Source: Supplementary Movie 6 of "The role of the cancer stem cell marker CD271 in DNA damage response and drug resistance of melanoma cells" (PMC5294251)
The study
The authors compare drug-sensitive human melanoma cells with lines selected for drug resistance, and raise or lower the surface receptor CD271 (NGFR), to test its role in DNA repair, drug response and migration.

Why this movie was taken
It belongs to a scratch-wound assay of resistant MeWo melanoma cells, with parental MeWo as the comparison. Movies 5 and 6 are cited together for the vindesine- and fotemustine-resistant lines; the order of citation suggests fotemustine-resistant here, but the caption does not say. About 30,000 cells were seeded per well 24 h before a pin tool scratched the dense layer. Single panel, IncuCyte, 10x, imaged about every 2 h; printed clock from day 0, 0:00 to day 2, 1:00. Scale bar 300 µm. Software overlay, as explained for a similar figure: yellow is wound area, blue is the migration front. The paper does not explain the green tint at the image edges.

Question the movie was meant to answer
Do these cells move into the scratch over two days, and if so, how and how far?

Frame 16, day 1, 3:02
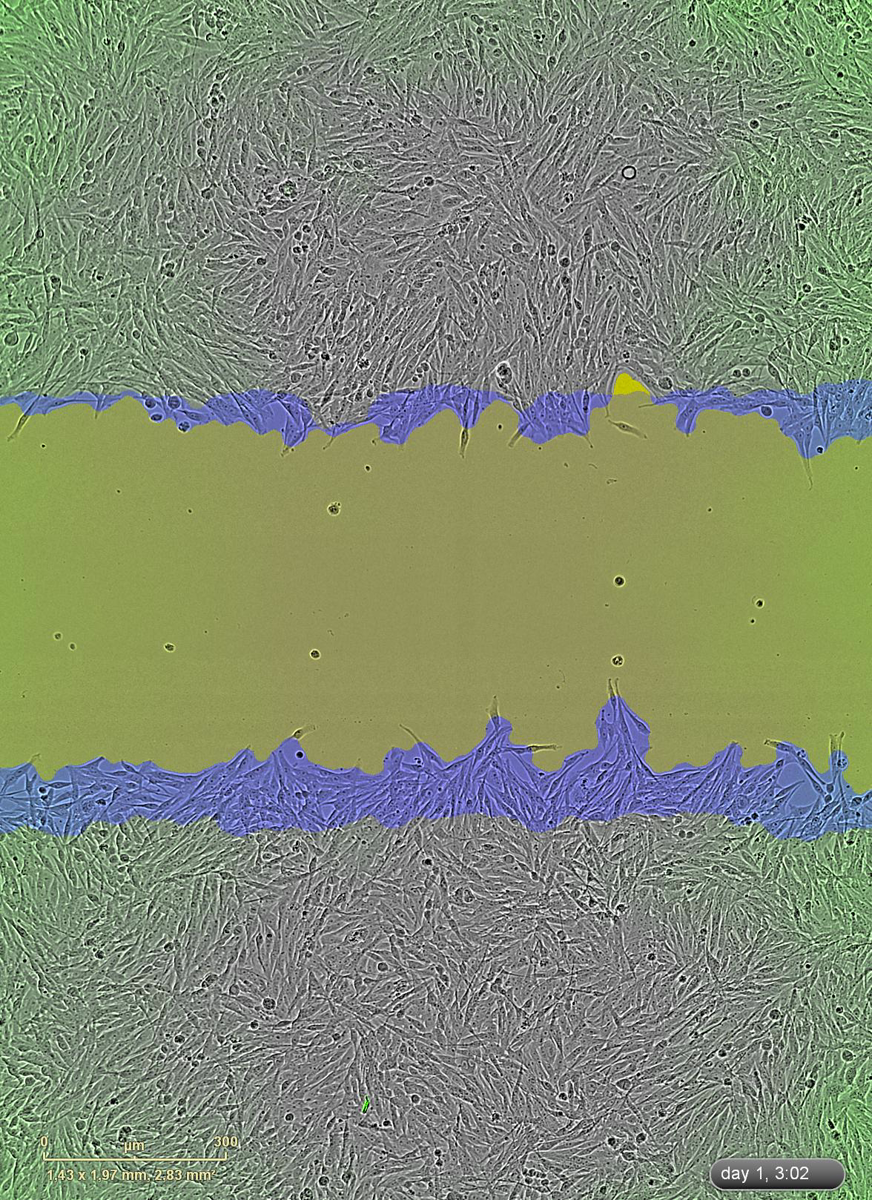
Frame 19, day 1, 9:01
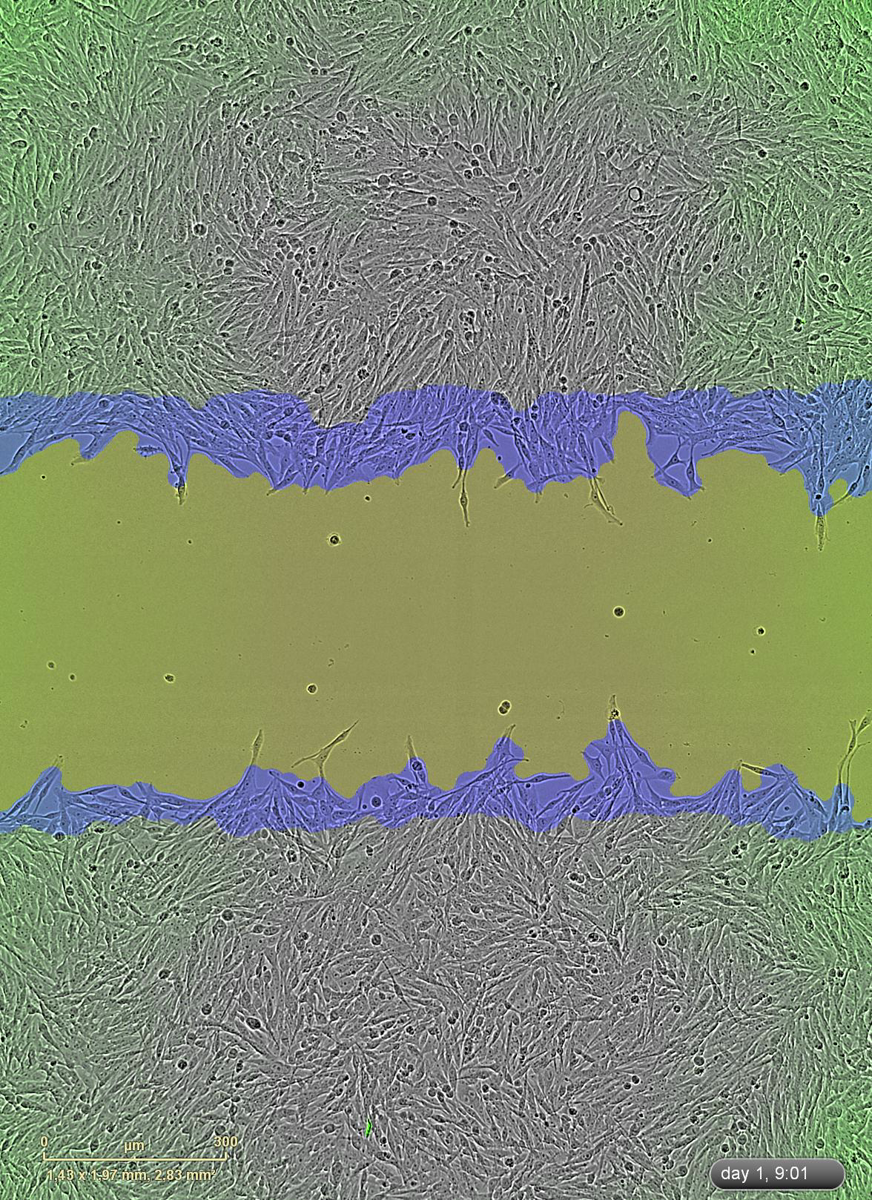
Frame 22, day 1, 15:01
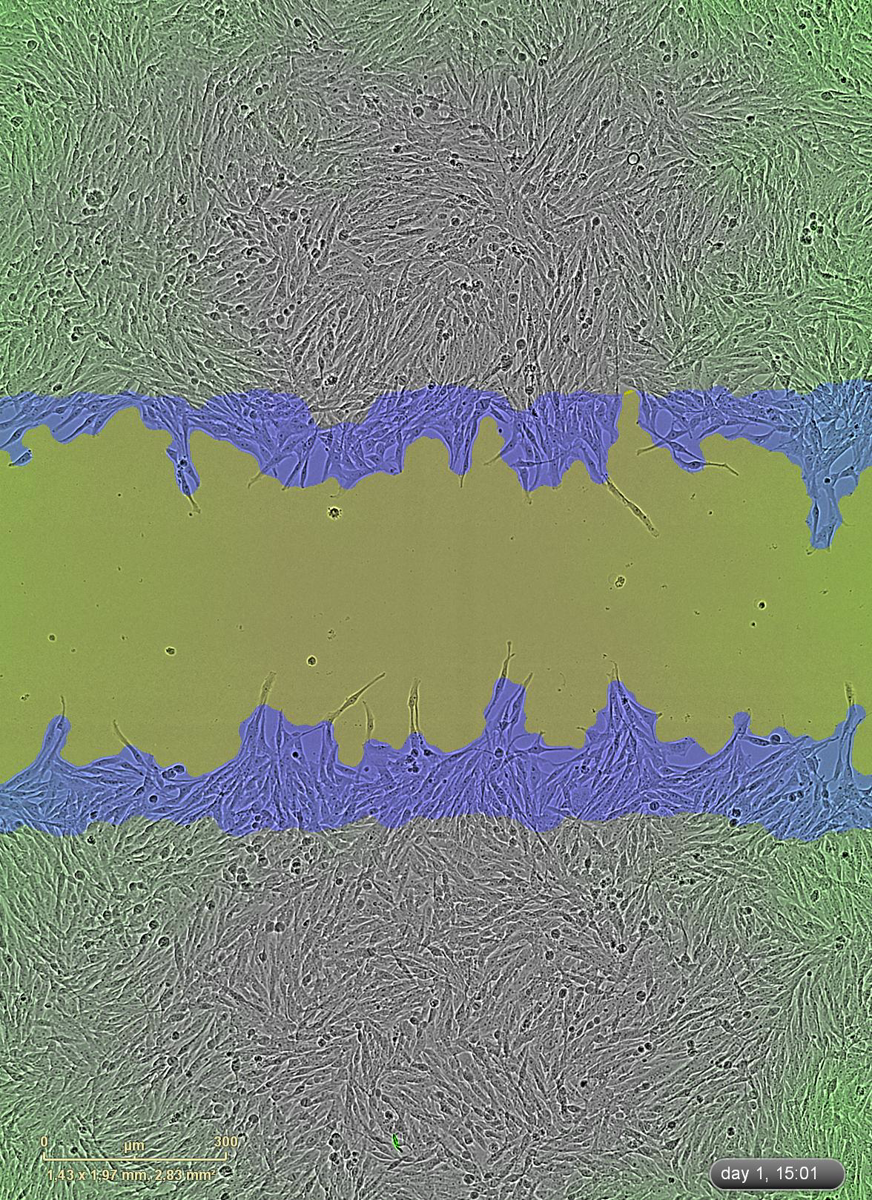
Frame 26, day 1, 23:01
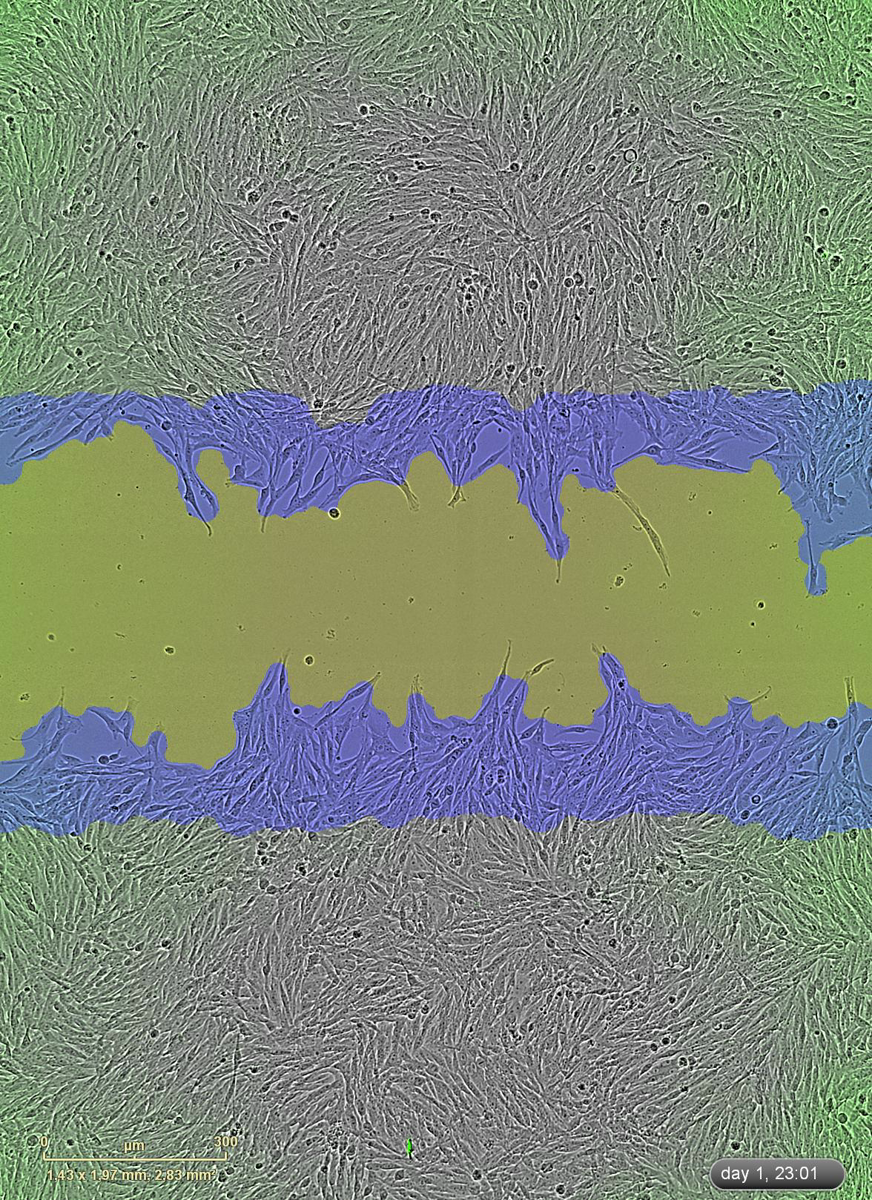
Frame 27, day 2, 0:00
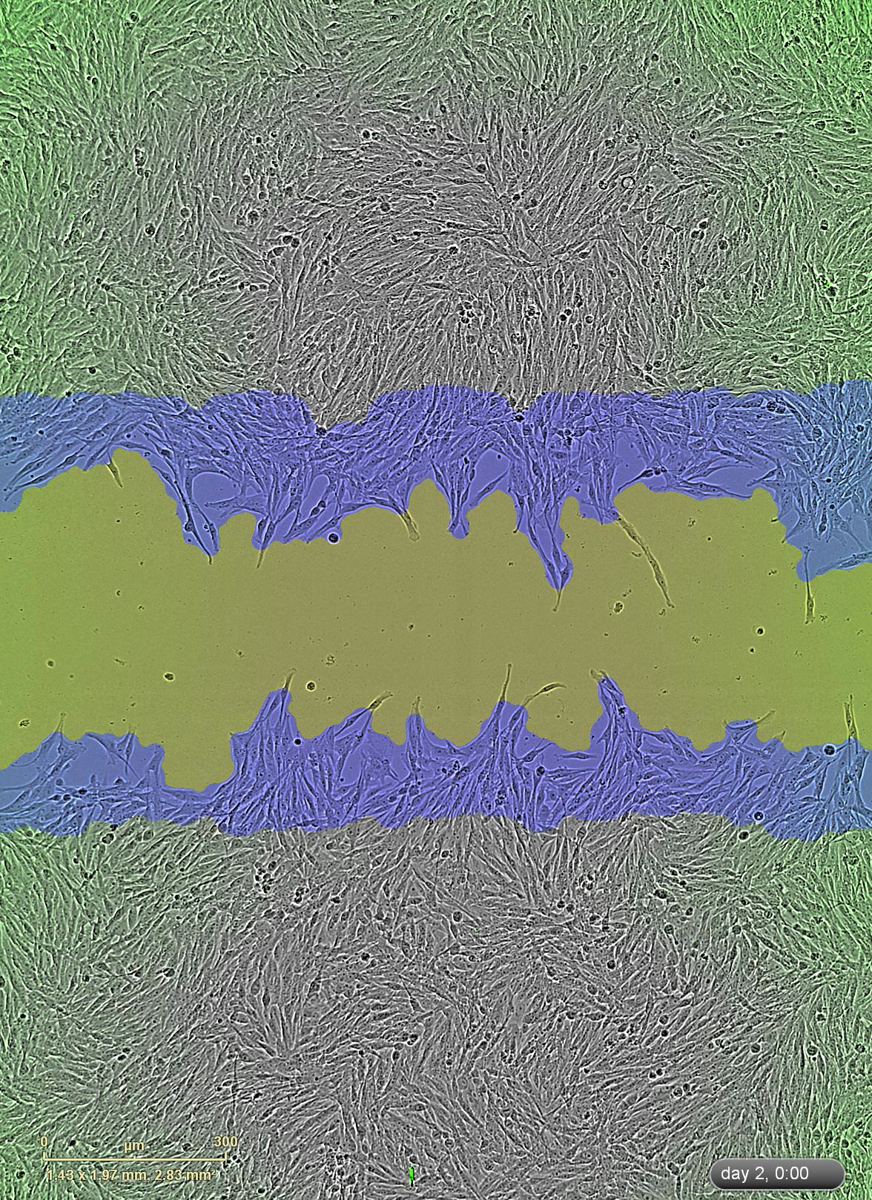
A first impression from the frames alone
Cells that lose contact with the sheet travel obliquely or along the margin, while attached files point into the wound. Seen: the freed upper spindle crosses along the hollow mouth, the freed lower spindle runs obliquely, and the nearly free slim spindle bends along the margin. The multicellular files and wedges stay roughly perpendicular to it. Known: neural crest cells, from whose lineage melanocytes come, can polarise away from contacts (contact inhibition of locomotion). Inference: contact behind a leader may supply the inward cue, so a released cell loses it, turns sideways and meets the sheet again. This would explain both the brief solo phases and the dominance of files. Only a few cells are available, and some attached cells also point sideways.

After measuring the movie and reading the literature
Leaving the sheet does not consistently turn cells
Some melanoma cells that break away from the edge of a scratch do move at a slant or along the edge, but in the six cells that could be followed through release only two turned towards the edge at that step and four turned slightly inward, so the movie does not show that losing neighbours sends a cell sideways.

When a melanoma sheet spreads into a scratch, a leader that loses its neighbours might also lose its sense of direction. The first reader thought this movie shows that: released spindles go sideways while attached files point inward. The sightings are largely right; the contrast is unproven and the cause is untested here.

After correcting the movie's vertical jumps, the upper spindle does cross the mouth of the hollow at about 17-23 degrees to the margin while free, and the lower one is oblique, yet still gains about 40 um of wound in four hours. Two steep cases were not noted: an upper-right cell that stays at 86-88 degrees after release, though almost stationary, and the second-wedge leader at 74 degrees, possibly after a division.

The idea needs released cells to turn towards the margin. Six cells could be followed through release, four here and two in the CD271-raised MeWo movie. Between the last attached and first free frame, two of six turned towards the margin and four of six turned inward, none by more than 12 degrees. The upper spindle was already oblique before it left. One of the six, the lower spindle, does behave as proposed: 48 degrees attached, down to 23 free, 44 when touched again. Its link to the sheet between two frames is inferred. One Movie 4 cell drifts from 78 to 60 degrees, but mostly while still attached.

The population counts lean the first reader's way without settling it. Four of six free cells lie at or below 40 degrees, against 34 of 132 attached protrusion-frames; the distributions do not differ significantly (p=0.17-0.19), and the one borderline test (p=0.049) uses a cutoff chosen afterwards and repeated measurements. I had suspected that geometry lets only parallel spindles look free near the margin. Tested with random orientations at the real positions, this explains one or two cells, not the main pair. Isolated cells in Movie 3 lie parallel for hours with no release seen, so alignment need not mean lost contact.

The paper and its two figures for this assay report wound width only. That contact polarises neural-crest-lineage cells outward is known from neural crest and scratched Schwann cells. Best reading, about 60%: release causes no consistent turn and spindles mostly keep their axis; a contact cue in some cells remains possible, about 20%. Six cells at two-hour sampling cannot exclude it; tracking labelled nuclei every 5-10 minutes through dozens of releases would.

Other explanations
(1) First reader: contact behind a leader gives the inward cue and its loss turns the cell sideways, about 20%. For: B, and weakly A (A's 68 deg at f18 on contact may include a neighbour); established in neural crest. Against: G, I and both Movie 4 cells (4 of 6) do not turn sideways at release; attached cells also lie sideways (K, and the chain A joins). (2) Local margin shape steering cells, about 10%: local margin tilt is 19-21 deg at A and 5-28 deg at G, similar to their axes, but signs were not compared. (3) Pin marks or residue along the scratch, about 10%. For: in Movie 3 isolated cells lie at 0-14 deg for hours without a release seen. Against: Movie 5 free cells have median 40 deg and steep free cells exist. (4) Geometric selection, that only parallel spindles can look free near the margin: tested with random axes at the real positions. It matters for J (chance of looking free 0.63 shallow, 0 steep), C (0.95, 0.45) and partly G, but hardly for A at f17, B at f17 or I, and runs the other way for Movie 4 a; so it is not the main explanation.

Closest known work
Nearest: PMC2913244 (opened): Xenopus neural crest cells get outward polarity from contact; isolated cells protrude in all directions; same idea, tested with Rac1 FRET and N-cadherin inhibition. PMC11052573 (opened): Schwann cells in a scratch lose directed, persistent migration into the gap after N-cadherin knockdown; same kind of assay and lineage, but not spontaneous release. PMC4761371 (opened) and PMC3773336 (opened): contact-inhibition review and micropattern assay. PMC5574914 (opened): CD271 and melanoma wound width, no single-cell heading in passages read. PMC6305394 (opened): ovarian scratch assays, mesenchymal cells said to lack directionality. PMC2927909 (abstract opening only): malignant cells show diminished contact inhibition. Left as new: nothing established; only an uncounted possibility that some melanoma spindles, like B, respond to contact.

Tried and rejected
Red-channel segmentation found no free cells in Movie 6 although some are visible; it failed this positive control and was replaced by mean-channel segmentation, which finds B, C, I and J; it misses A and G, added by local segmentation. Mask angles for A at f18 (68) and B at f15 (13) probably include neighbours; the mask-free axis gives 48 for B at f15. My own first main explanation, geometric selection, was tested and demoted. Not run: axis change in a separate set of tracked attached cells; only non-release frames of the same tracks were compared. C is excluded from the release count because a division at f19 is likely.

